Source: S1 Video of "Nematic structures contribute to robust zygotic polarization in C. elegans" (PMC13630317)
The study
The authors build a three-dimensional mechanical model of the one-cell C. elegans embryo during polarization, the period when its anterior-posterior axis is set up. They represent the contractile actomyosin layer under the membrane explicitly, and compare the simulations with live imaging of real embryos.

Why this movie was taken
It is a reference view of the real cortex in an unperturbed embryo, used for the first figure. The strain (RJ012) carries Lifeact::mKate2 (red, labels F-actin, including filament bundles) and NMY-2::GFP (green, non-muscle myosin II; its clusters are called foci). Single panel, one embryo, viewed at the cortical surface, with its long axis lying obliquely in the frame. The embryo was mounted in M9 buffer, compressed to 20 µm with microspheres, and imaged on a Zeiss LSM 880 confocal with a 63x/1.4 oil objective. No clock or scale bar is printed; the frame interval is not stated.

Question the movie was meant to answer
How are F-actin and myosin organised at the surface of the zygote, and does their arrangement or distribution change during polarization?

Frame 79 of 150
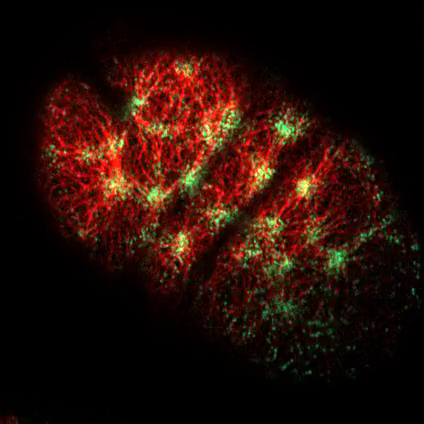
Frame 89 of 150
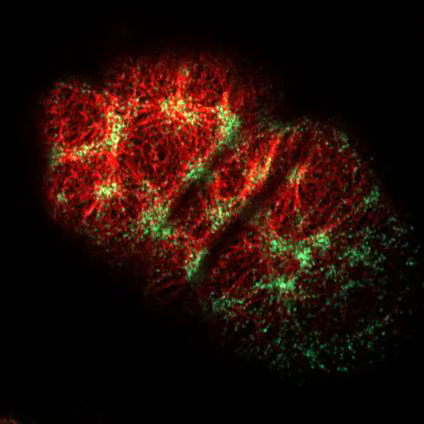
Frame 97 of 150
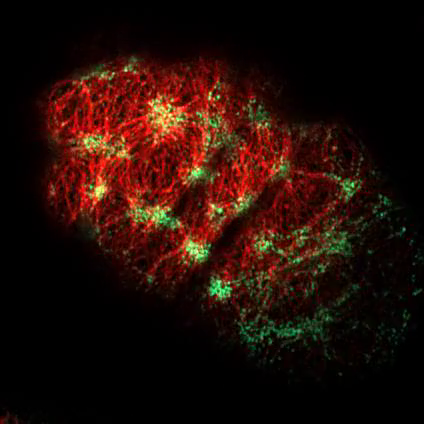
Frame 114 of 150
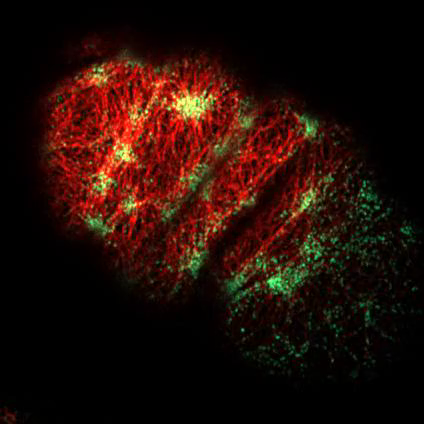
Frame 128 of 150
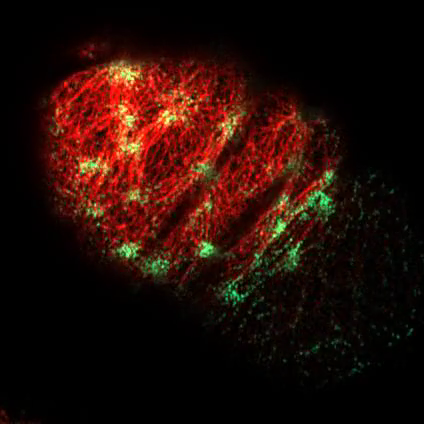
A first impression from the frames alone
A myosin-rich, actin-poor focus seems pinned in the second fold for about 40 frames while neighbouring foci turn over. Seen: in nearly every sampled frame from 89 to 128, a soft-edged NMY-2 patch with little Lifeact lies at about the same mid-fold site. Over the same interval, surface foci further anterior form, stretch and disperse within roughly 5-15 frames. Established: pulsed foci normally dissolve through delayed RhoA inhibition and actin turnover. Inference: the fold may hold a non-pulsing contractile state, or keep trapping arriving myosin, so pulse lifetime could depend on local geometry or compression. Caution: successive foci may replace one another there, and myosin on a tilted, out-of-focus wall would look blurred and actin-poor.

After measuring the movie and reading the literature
A myosin patch keeps re-pulsing beside one fold
In one worm embryo, one patch of motor protein at the edge of a surface fold stayed almost still for about 55 frames while it brightened and faded three times, so it was long-lived in place but not steady.

What cannot be tested comes first. There is one surface movie, one embryo and one outlying site. No z-stack, FRAP or RhoA sensor exists, so why the patch stays is untested.

The first reader saw a myosin patch pinned in the second fold while other foci came and went. The patch is real. It assembles around frames 73-76 on the anterior lip and stays until about frame 130, with a centroid scatter of 3-4 pixels. Asked how long each place kept a myosin focus, this one comes first of 8,371 grid points: 50 frames, against a 95th percentile of 15. Occupancy along the fold exceeds the anterior surface. But only 1 of 3 leading fold sites is an outlier; the other two, at 36 and 35 frames, match surface sites. The loosest threshold lets surface pixels reach the same run, and some surface foci also sat nearly still for 34-40 frames, one with three peaks. The site was also chosen because it looked persistent.

The idea of a non-pulsing state fails. Green signal peaks near frames 80, 105 and 125 and falls by about half between them. Autocorrelation time is ordinary. The spacing, 25 and 20 frames, is at the long end of that seen on other long tracks: 3 of 15 spacings there reach 20. Myosin does not vanish between surges, so separate pulses and one remodelling focus cannot be fully told apart.

Overall the patch is not unusually poor in actin: its green-to-red ratio matches other foci on the fold and foci up to 50 pixels posterior. It was greener and softer in frames 76-83, and soft lobes flank the groove in frames 116-123, as a sloping wall would give.

The simplest account is ordinary pulses recurring where the cortex scarcely moves. The flow measurement meant to test this was inconclusive: the green channel suggests slow motion at the site, the red does not clearly agree, and correlations are low. Trapping by fold shape remains possible but has little support.

In S3 myosin rides in folds for 15 or more frames, but those folds move, surface clusters persist too, and fold signal was not higher.

In the passages read, the source paper says foci create ruffles and bundles persist for minutes, and describes no such site; its figures could not be opened. The nearest opened work explains zygote pulses by a RhoA oscillator. What is left as new is one fold-lip site with recurring surges. The search was limited and a key pulse paper was not open.

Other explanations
1. A non-pulsing locked state in the fold (5%). For: detected throughout f76-130 in one linked track. Against: two-fold rises and falls, ordinary autocorrelation time.
2. Fold shape traps myosin or promotes new pulses (15%). For: the top-ranked site is on the fold and fold occupancy exceeds the anterior surface. Against: only 1 of 3 fold sites is an outlier; another track on the same fold (f76-122) drifted 47 px with one peak; nearly still re-pulsing foci also occur on the surface; the site was chosen after looking; published averages show no local rise of RhoA or NMY-2 at the pseudocleavage furrow, a different furrow (PMC5117871).
3. Projection of a sloping wall as the main cause of persistence (15%), and a likely contributor to blur. For: soft lobes on both sides of the groove in f116-123; myosin lines fold walls in S3; softer contrast in f76-83 (0.16 against 0.22). Against: ordinary contrast in most frames. Untested without z-stacks.
4. Display, bleaching or repeated-frame artefact (<3%). Against: checks.

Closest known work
Nearest: PMC5354522 (opened, passages): a RhoA oscillator produces pulsatile myosin foci in the zygote, and stronger advection lengthens the modelled period. Same: pulsing foci. Left as new: one site on a fold lip where surges recur in place.
PMC13630317 (opened, source): foci generate ruffles and bundles and foci persist for minutes; no single focus followed at a fold in the passages read.
PMC5117871 (opened, passages): flow aligns filaments at the pseudocleavage furrow with no local rise of RhoA or myosin; averaged AP profiles, not individual foci in ruffles.
PMC6053242 (opened, passages): models the furrow; says ruffle mechanism is unclear and foci may be needed; no focus tracking.
PMC6279378 (recalled as the excitable-RhoA pulse paper) is not in the open collection. Munro et al. 2004 was not opened, known only through the source.

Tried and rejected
A one-step maximum tracker jumped to neighbouring foci before about frame 75 and at frames 95-97; replaced by global linking and fixed windows. Lag-1 flow came out at whole pixels and could not separate site from surroundings; lag-3 was noisy and inconclusive. Fixed-pixel peak spacing on the surface (median 33 frames, n=149) mixes pulsing with drift and was not used as a period. In S3, NMY-2 at folds was not higher than elsewhere (85 against 93); the outline mask is poor, but the result gives no support for fold enrichment. Frames were not converted to seconds.

